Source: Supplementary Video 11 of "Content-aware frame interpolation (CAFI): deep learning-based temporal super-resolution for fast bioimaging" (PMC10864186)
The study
The authors test two deep learning networks, Zooming SlowMo (ZS) and Depth-Aware Video Frame Interpolation (DAIN), that predict images lying between two recorded images, either in time or along the z axis, in microscopy data.

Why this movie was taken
It demonstrates interpolation of a 4D (3D plus time) spinning-disk confocal dataset of A2780 cells with fluorescently labelled fibronectin (grey; data from Kaukonen et al.). Three panels show the same field: left, Input; middle, CAFI (DAIN); right, CAFI (ZS). Captions below name the part shown: "Temporal - Interpolation" at the start and "Axial - Interpolation" at the end. The networks were trained on data in the time dimension, and the same fine-tuned network was used for both dimensions. In an axial part, changes between frames may therefore reflect depth rather than time. Text and panels may fade in or out. A clock is printed in each panel (00:00 in the first frame, 36:00 in the last); its units are not stated. Scale bars 5 µm.

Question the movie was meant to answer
How do the sequences from the two networks compare with the input, and with each other, in time and in depth?

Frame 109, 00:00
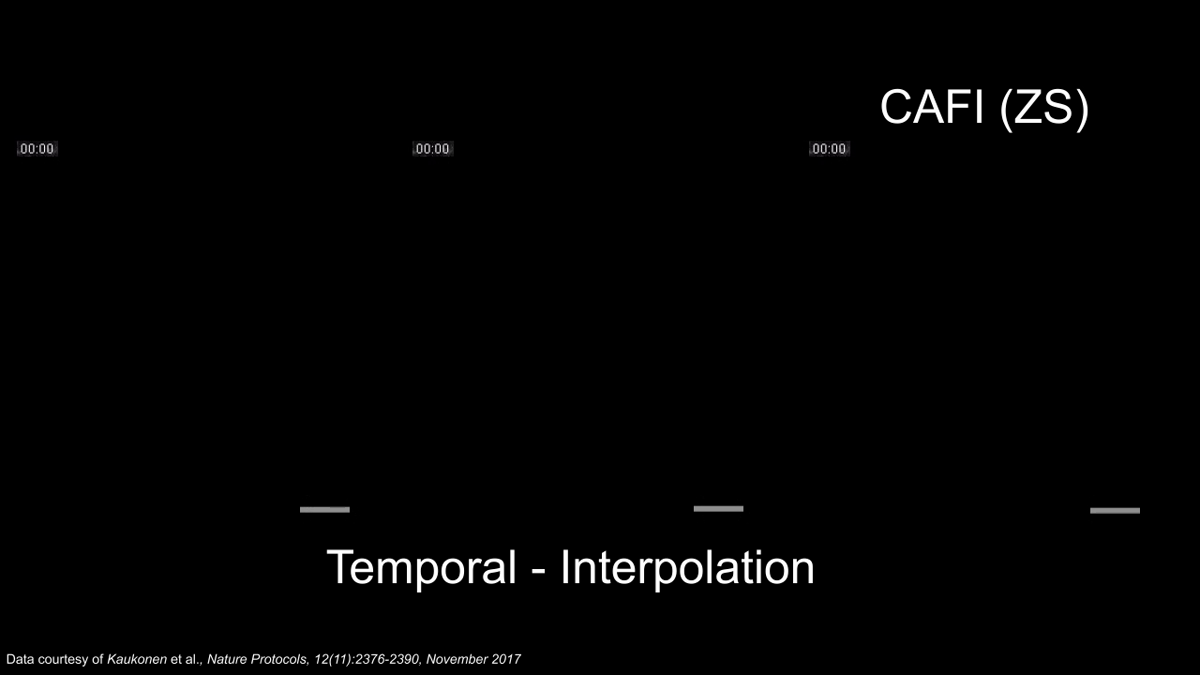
A2780 cells are a human ovarian carcinoma line, and here they are imaged with fluorescent fibronectin, so the signal reports the matrix protein rather than membranes, nuclei or cytoskeleton. From other work, fibronectin is secreted as a dimer. Cells bind it through integrins, chiefly α5β1, and actomyosin tension stretches it, exposing sites that let dimers join into insoluble fibrils. Migrating cells grip these fibrils, pull and bend them, and can internalise and recycle fibronectin with its integrins. The cited protocol concerns cell-derived matrices, so this fibronectin probably forms a fibrous meshwork on and through which the cancer cells move, though that is not yet shown. Cells themselves may be evident only through the fibres they displace or the fibronectin they take up.

The test is whether two networks, DAIN and ZS, can fill in plausible matrix positions between recorded time points, and later between recorded depths. Fibres that bend smoothly should be easier to predict than ones that jump, release or cross between samples.

At 00:00 no fibronectin is visible in any panel, neither the input nor the two interpolations. With the panels probably still fading in, this darkness says nothing about whether matrix is present, so the system's starting state remains unknown.

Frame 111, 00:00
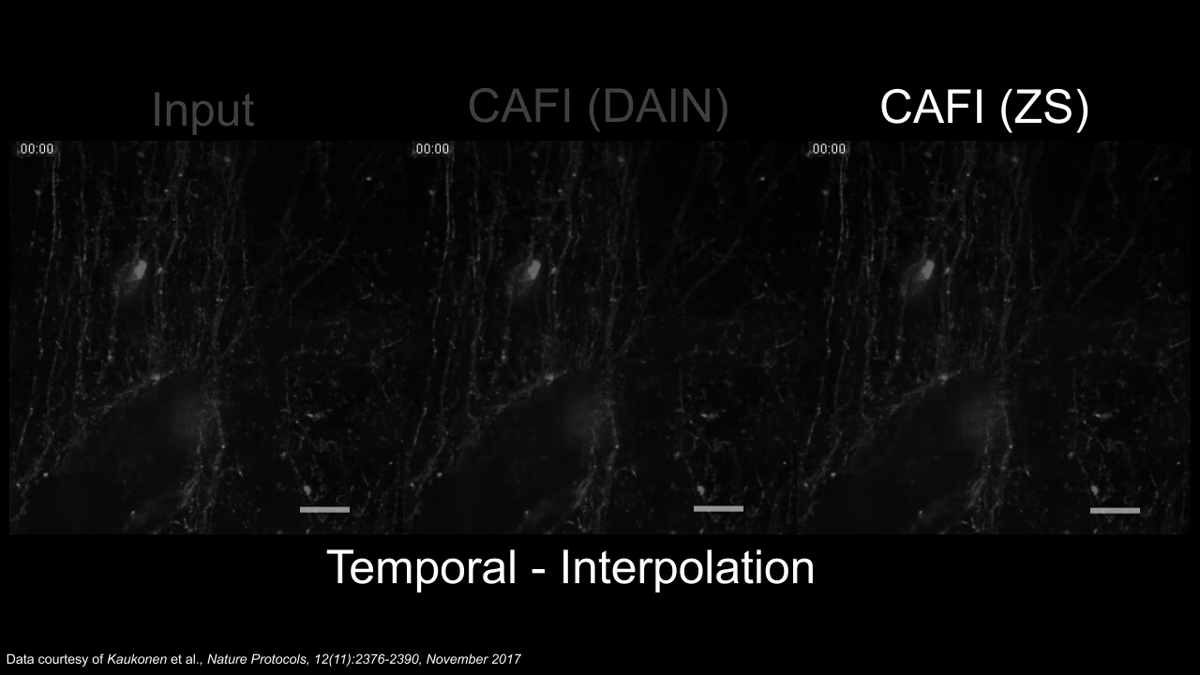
The fibronectin is already assembled into a fibrillar network, supporting the earlier guess of a meshwork. Its appearance is only the panels fading in, since the clock still reads 00:00, so no assembly has been seen. Many fibrils run roughly parallel as thin, beaded strands, while the matrix to one side is sparser and more punctate. In other cell-derived matrices such alignment reflects the traction of the cells that deposited it, and that is probably its origin here.

Fibronectin also borders a large dark zone, over 15 µm across, with fibrils gathering along its upper edge and flank. This is probably an A2780 cell body excluding or pushing aside matrix, although a natural gap in the meshwork is possible. A compact bright body a few micrometres long among the fibrils could be clumped or internalised fibronectin.

All three panels show the same arrangement, giving a shared starting point but no test of interpolation yet.

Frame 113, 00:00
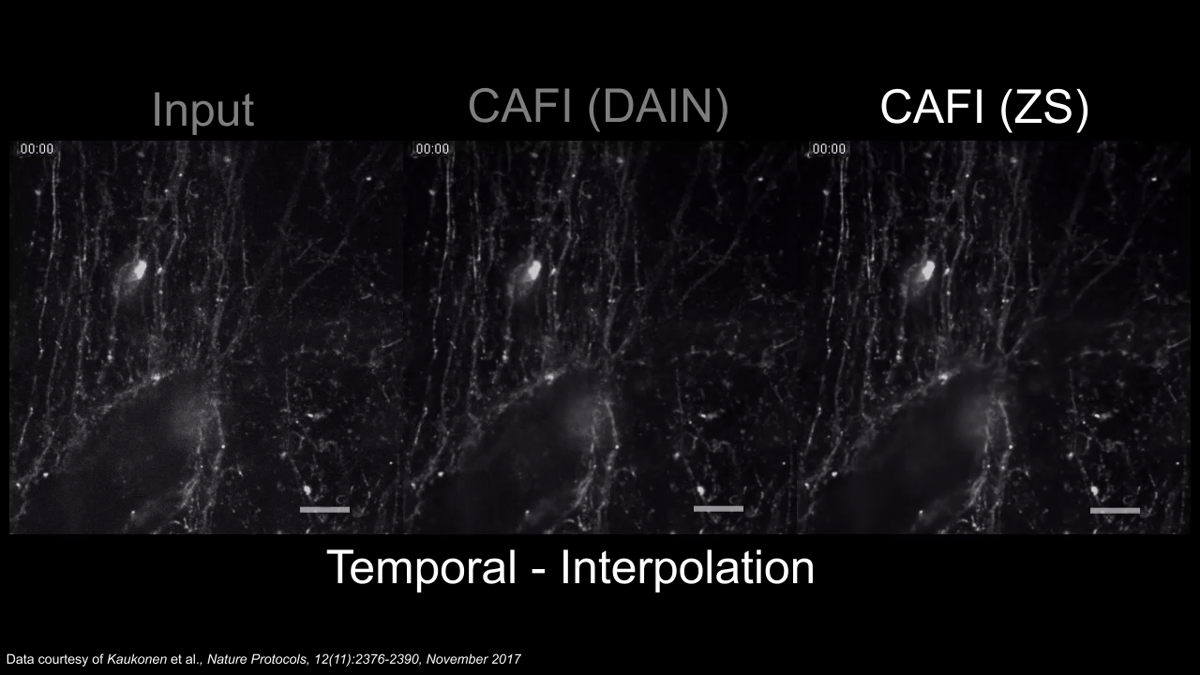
The fibronectin network has not moved: every fibril and bright spot keeps its place while the clock stays at 00:00, so the brighter signal is the fade-in finishing and not matrix being deposited.

The fuller signal does sharpen the picture of the presumed cell. Fibrils from the aligned array end at or merge into the dark zone's upper border, with a bright spot there, and others bundle along its flank. That fits a cell gripping and gathering fibronectin at its edge through integrins, although a cell that merely pushed fibres aside could look similar.

Inside the zone, near its upper flank, lies a diffuse haze without fibrils, perhaps fibronectin above or below the focal plane, or a pool within the cell. The compact bright body now clearly has a fainter rounded part beside it, which would suit cell-associated material or debris as well as a clump. Only movement can separate these options.

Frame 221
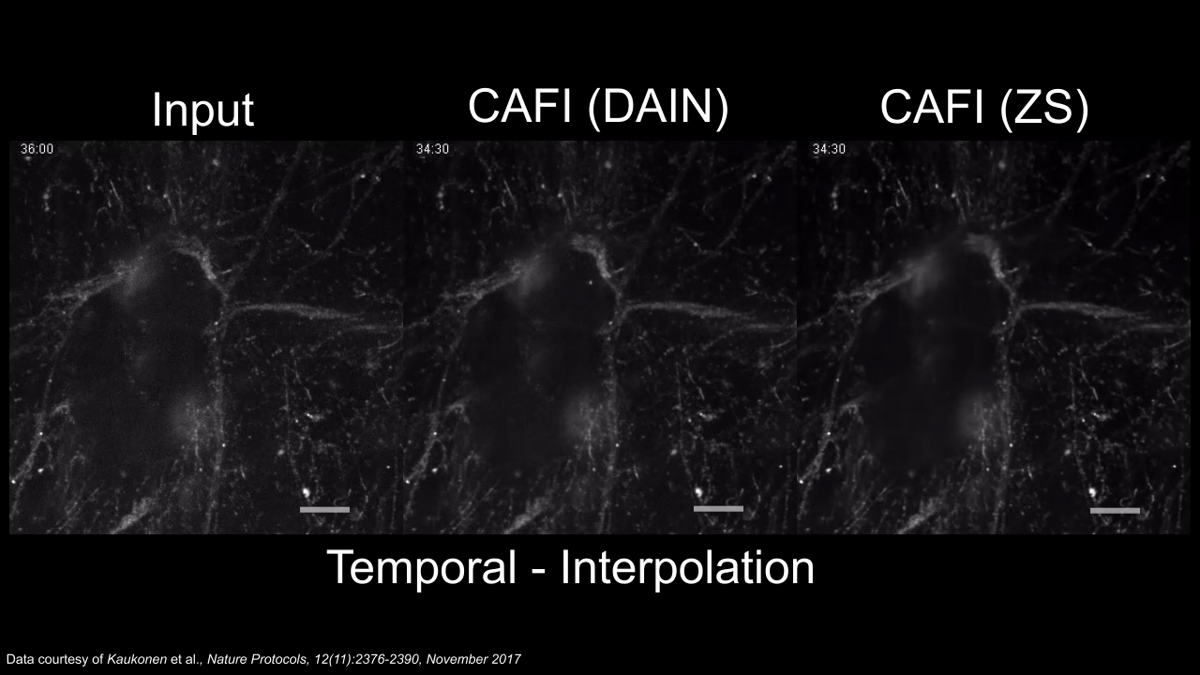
An A2780 cell is most likely advancing into the aligned fibronectin: the fibril-poor zone pushes its upper border forward by roughly 13 µm, while the punctate matrix off its flank stays put, ruling out stage drift. This argues against a passive gap. The border barely moves at first, then the zone breaches it between about 12:00 and 15:00, leaving remnants of the old edge behind that later fade.

Ahead, parallel fibrils give way to fibronectin gathered along the front, and a lateral strand condenses into a taut-looking cable ending at the flank. Integrin-coupled actomyosin traction probably bundles these fibres; degradation, uptake or displacement out of focus could also explain the lost fibrils. The compact bright body stays nearly in place until the front arrives, then dims to a haze in this plane, either because the clump breaks up or because it leaves the focal plane. Short fibrils reappear at the rear.

Both networks keep the cable and front at 34:30, though ZS looks smoother at the front. The movie is just past its turning point: the input still prints 36:00 but has already stepped back to the preceding recorded image, so printed clocks are not a safe match between panels.

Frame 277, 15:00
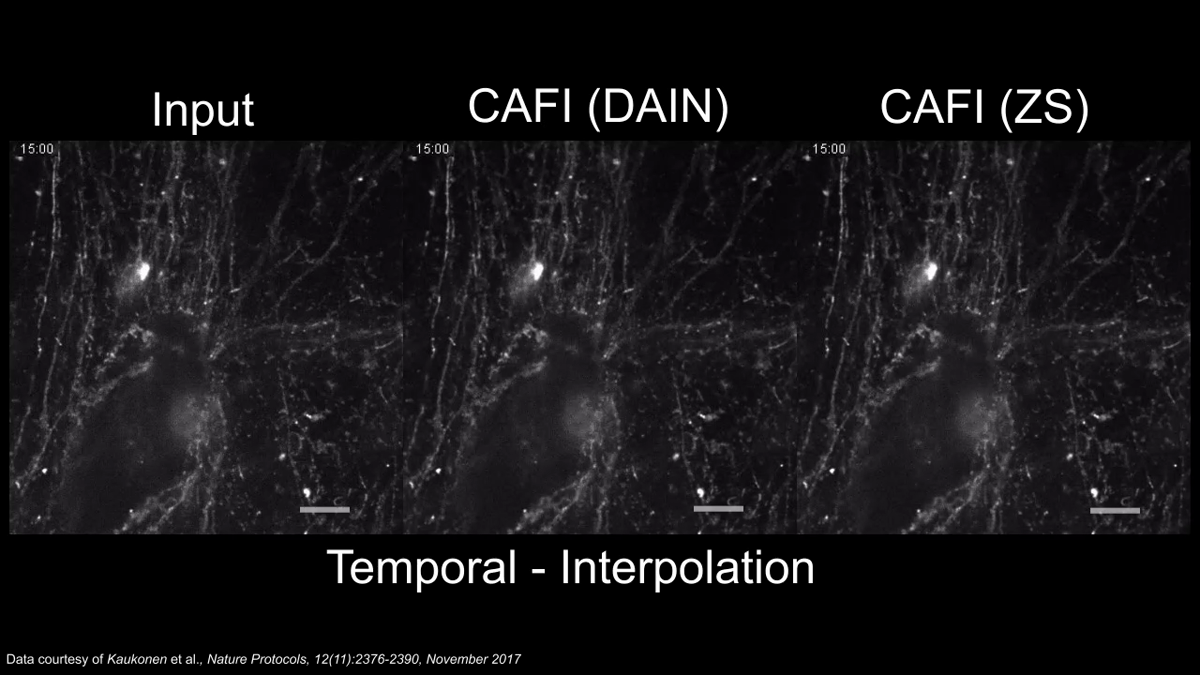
The cell is not retreating and the matrix is not healing: the clock runs backward from 36:00 to 15:00, so the same advance is being replayed in reverse. In true time order, the presumed A2780 cell at 15:00 has a small fibril-free lobe just beyond its old border, whose fibronectin remnants still lie behind it. The lobe widens until its edge reaches the compact bright body at about 21:00–24:00. That body then smears along the front and loses brightness, but it keeps a bright core until about 30:00 and becomes a haze in this plane only in the last steps.

The loose lateral strands condense into a cable between about 16:30 and 22:30, as the lobe widens beside them. That timing favours traction gathering existing fibrils over new deposition, though it does not measure force. The diffuse haze on the flank stays in place while the front advances, so it is probably out-of-focus matrix or part of a cell body lagging behind its protrusion.

The panels agree at 15:00, but that is a recorded time point, so it tests the networks little; around 21:00–24:00 both networks lose fine texture in the fibrils that move at the front.

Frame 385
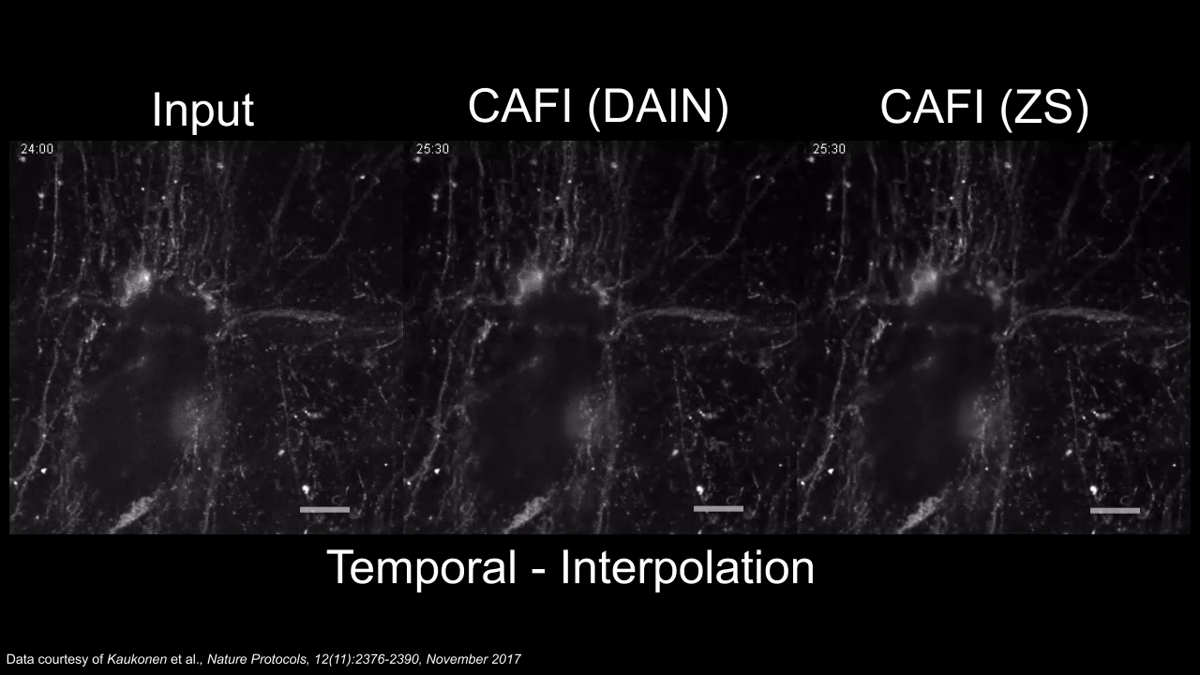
The cell's advance is played again, not repeated: the clock runs back to 00:00 and then forward to 24:00, so this is the same single event and adds no independent evidence. Watched in true order, the presumed A2780 cell holds a smooth, oblique border until about 04:30. A small tuft of fibronectin then rises at its tip by 07:30–09:00, before the breach. That probably marks a local protrusion tugging or lifting fibrils, with the main advance following between about 12:00 and 24:00.

The matrix also reorganises away from the front. The fibronectin strand curving along the haze fades after about 04:30, while rear fibrils compact into a bright patch by 18:00, before the lateral strands have become a single cable. Traction at several sites around the cell would explain this, though focus changes could contribute.

At 25:30, a predicted time, both networks retain the front and cable. Each softens the fibrils that move at the front by a similar amount, while still matrix keeps most of its contrast; the input still shows 24:00.

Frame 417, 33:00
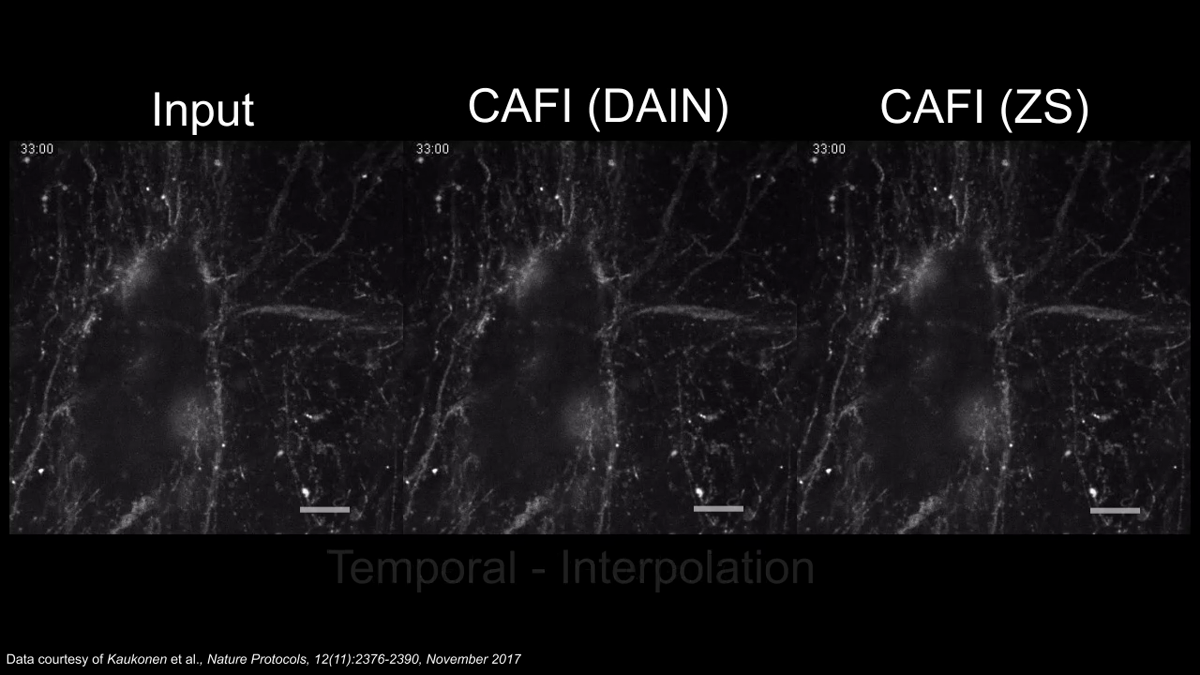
The presumed A2780 cell is still advancing, and its front narrows from a blunt dome into a wedge whose tip moves roughly 5 µm further between the aligned fibrils by 33:00. Fibronectin now lines both sides of the wedge instead of capping it, as expected if a protrusion parts the fibres and pulls them along its edges. The compact body keeps a bright core at 24:00 and fades to a haze along one side of the wedge by about 30:00–33:00 in this plane.

Along the opposite flank, fibronectin becomes a more continuous strand, while the lateral cable loses its curved link to the cell. That probably reflects released or redirected tension, though a focus shift could do the same. The rear patch also loosens.

At 31:30 both networks place the tip plausibly between the 30:00 and 33:00 inputs, but with less fine speckle. The stillness at 33:00 is a held frame while the caption fades, not a pause in migration. The held picture is one that printed 30:00 in the first pass, before the front became rounded and hooked. The wedge therefore precedes that rounded front, and times read in different passes can disagree by one recorded step.

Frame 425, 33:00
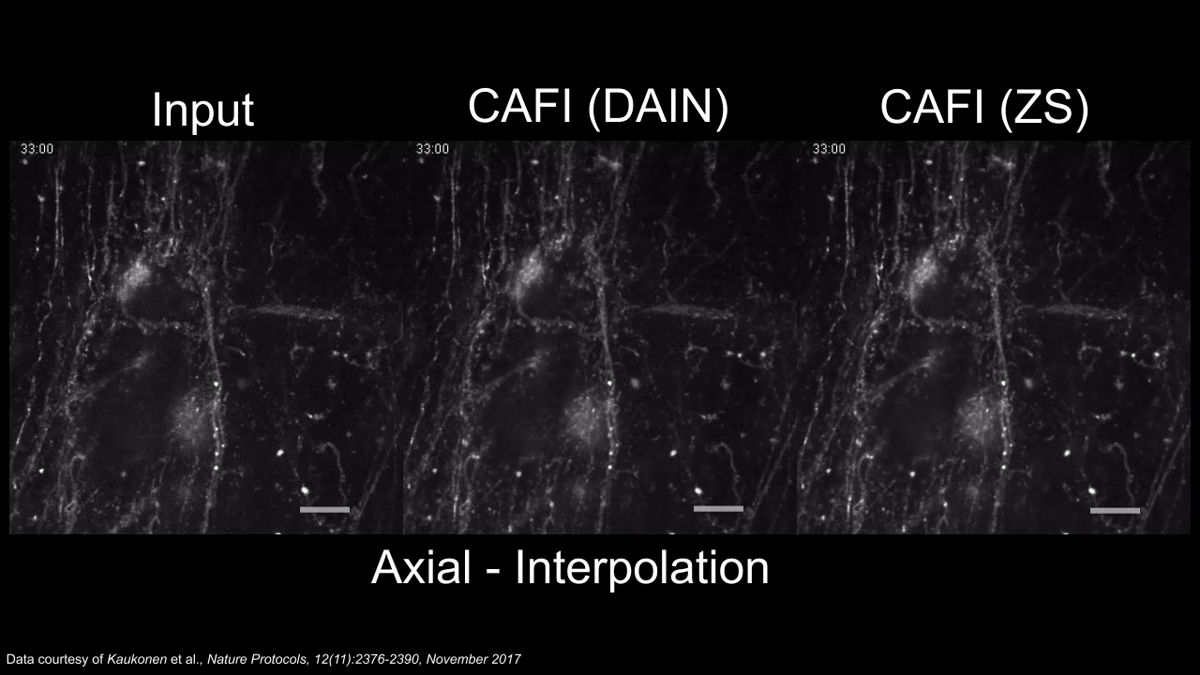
The A2780 cell has not moved: the clock stays at 33:00 while the view jumps to another depth, so in the two network panels the changes are differences between layers of matrix at one moment. The input's jump mixes depth with time, because its stack belongs to the preceding recorded time although it also prints 33:00. The network of fibres is layered around the presumed cell. At this depth a thin fibronectin arc crosses the fibril-poor zone behind its front, and an oblique strand runs deeper into it, possibly part of the old border. The zone is therefore not empty of matrix throughout its height, and fibrils probably pass above or below the cell. The flanking strand is a continuous, beaded cable here, while the lateral cable and rear patch weaken or vanish.

The flank haze resolves into fine puncta, indicating real fibronectin rather than only blur, either on the cell surface or internalised. The former compact body is brighter and better defined here, so its apparent dispersal was at least partly displacement out of focus.

The three panels keep the same structures, but the networks lie half a recorded layer further on, at a predicted depth, so this comparison tests little yet.

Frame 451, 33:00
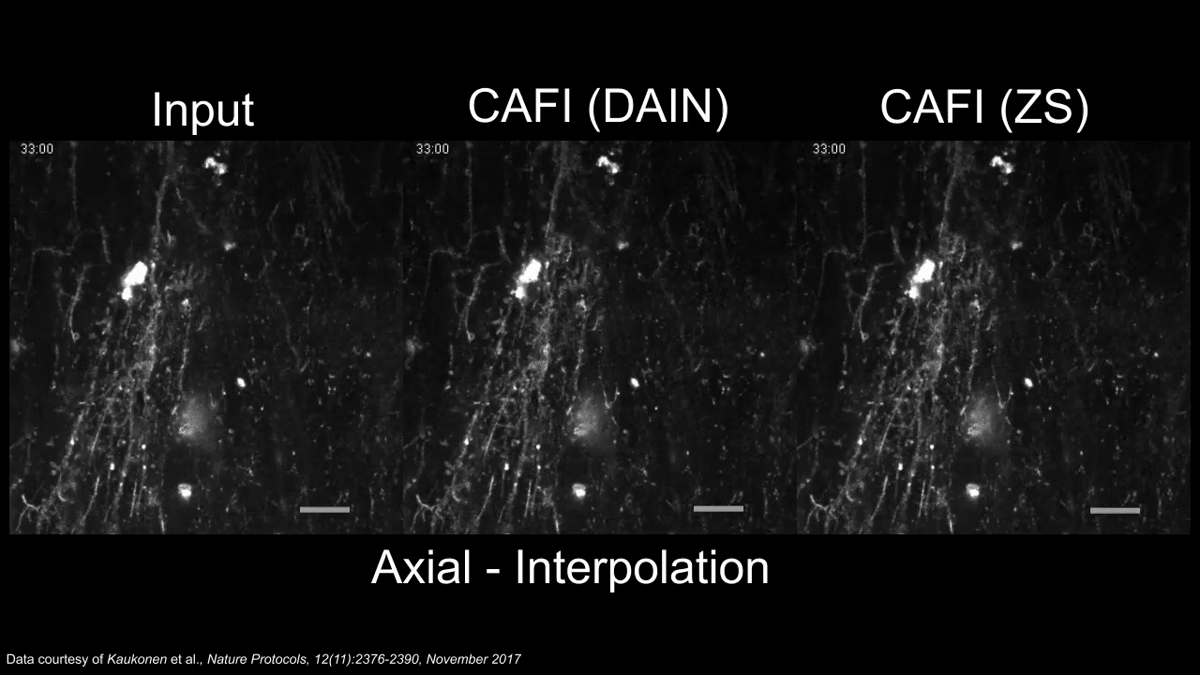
The A2780 cell is still fixed at 33:00, and stepping to another depth shows that its fibril-free interior closes over. The arc, the flanking cable and the lateral cable drop out, and a fan of short fibronectin fibrils fills most of the footprint, converging toward the wedge's tip and a single strand ahead. Matrix beside the fan is mostly sparse puncta, so this layer probably lies against the cell's upper or lower surface. In other cells, α5β1 fibrillar adhesions draw fibronectin into such streaks, but adhesions are unlabelled here.

The compact body is intensely bright and sharp-edged, so at this time it survives largely intact outside the earlier focal plane, and its fading there was displacement in depth more than break-up. The flank haze persists across these layers, suggesting a thick cell-associated pool, though out-of-focus light could contribute.

The input jumps between layers, whereas both networks show fading cables overlapping emerging fibrils. That is plausible in depth, but no recorded intermediate confirms it.

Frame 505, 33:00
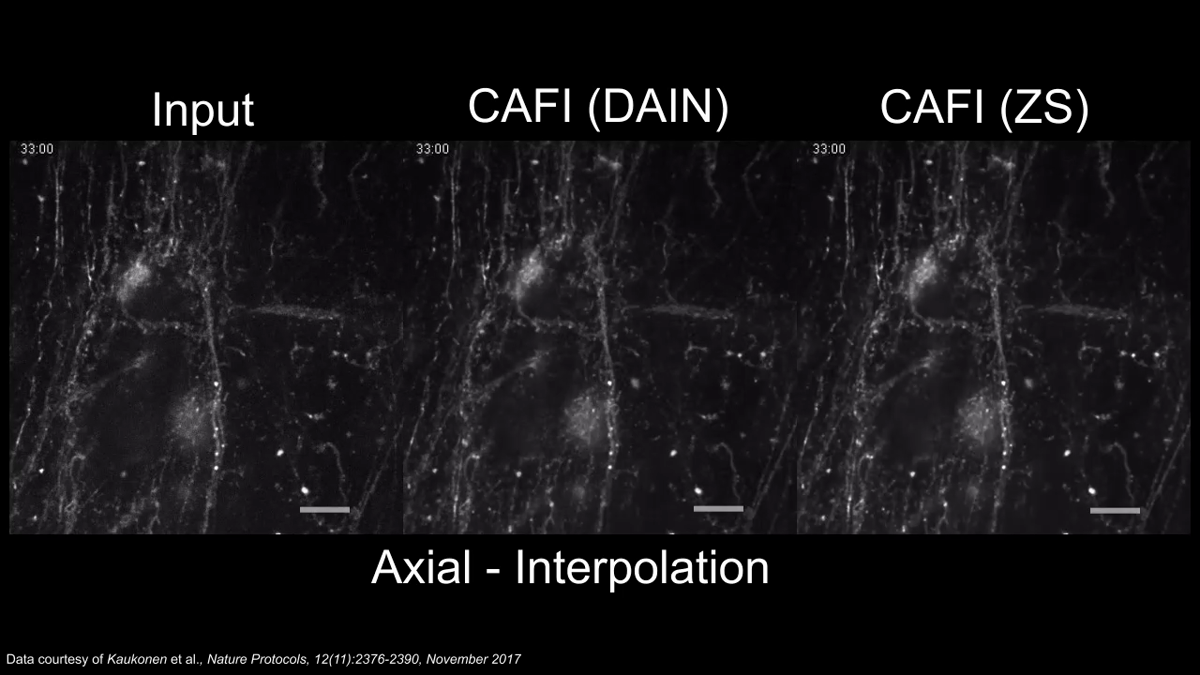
The A2780 cell is still held at 33:00; its interior closes and reopens because the depth scan goes past the fan layer, turns, and comes back through the fan to the arc-and-cable layer. Fibronectin outlines the presumed cell in three dimensions: beyond the fan, the short fibrils merge into fewer, thicker strands alongside fainter long fibrils, while on return the fan gives way to the fibril-poor interior bounded by the flanking cable. The cell probably lies against the fan on one side and is wrapped by cables at mid-height, though nothing labels its membrane.

The flank haze sharpens in the layer beyond the fan into compact, curled bright bodies, so my earlier reading of a thick pool was too strong: much of its spread is probably out-of-focus light. Aggregated or internalised fibronectin would both fit.

Both networks keep the arc and cable. During the return they show the cable more strongly than the input beside them, because they step through half-layers and so reach the cable's depth before the input changes slice.

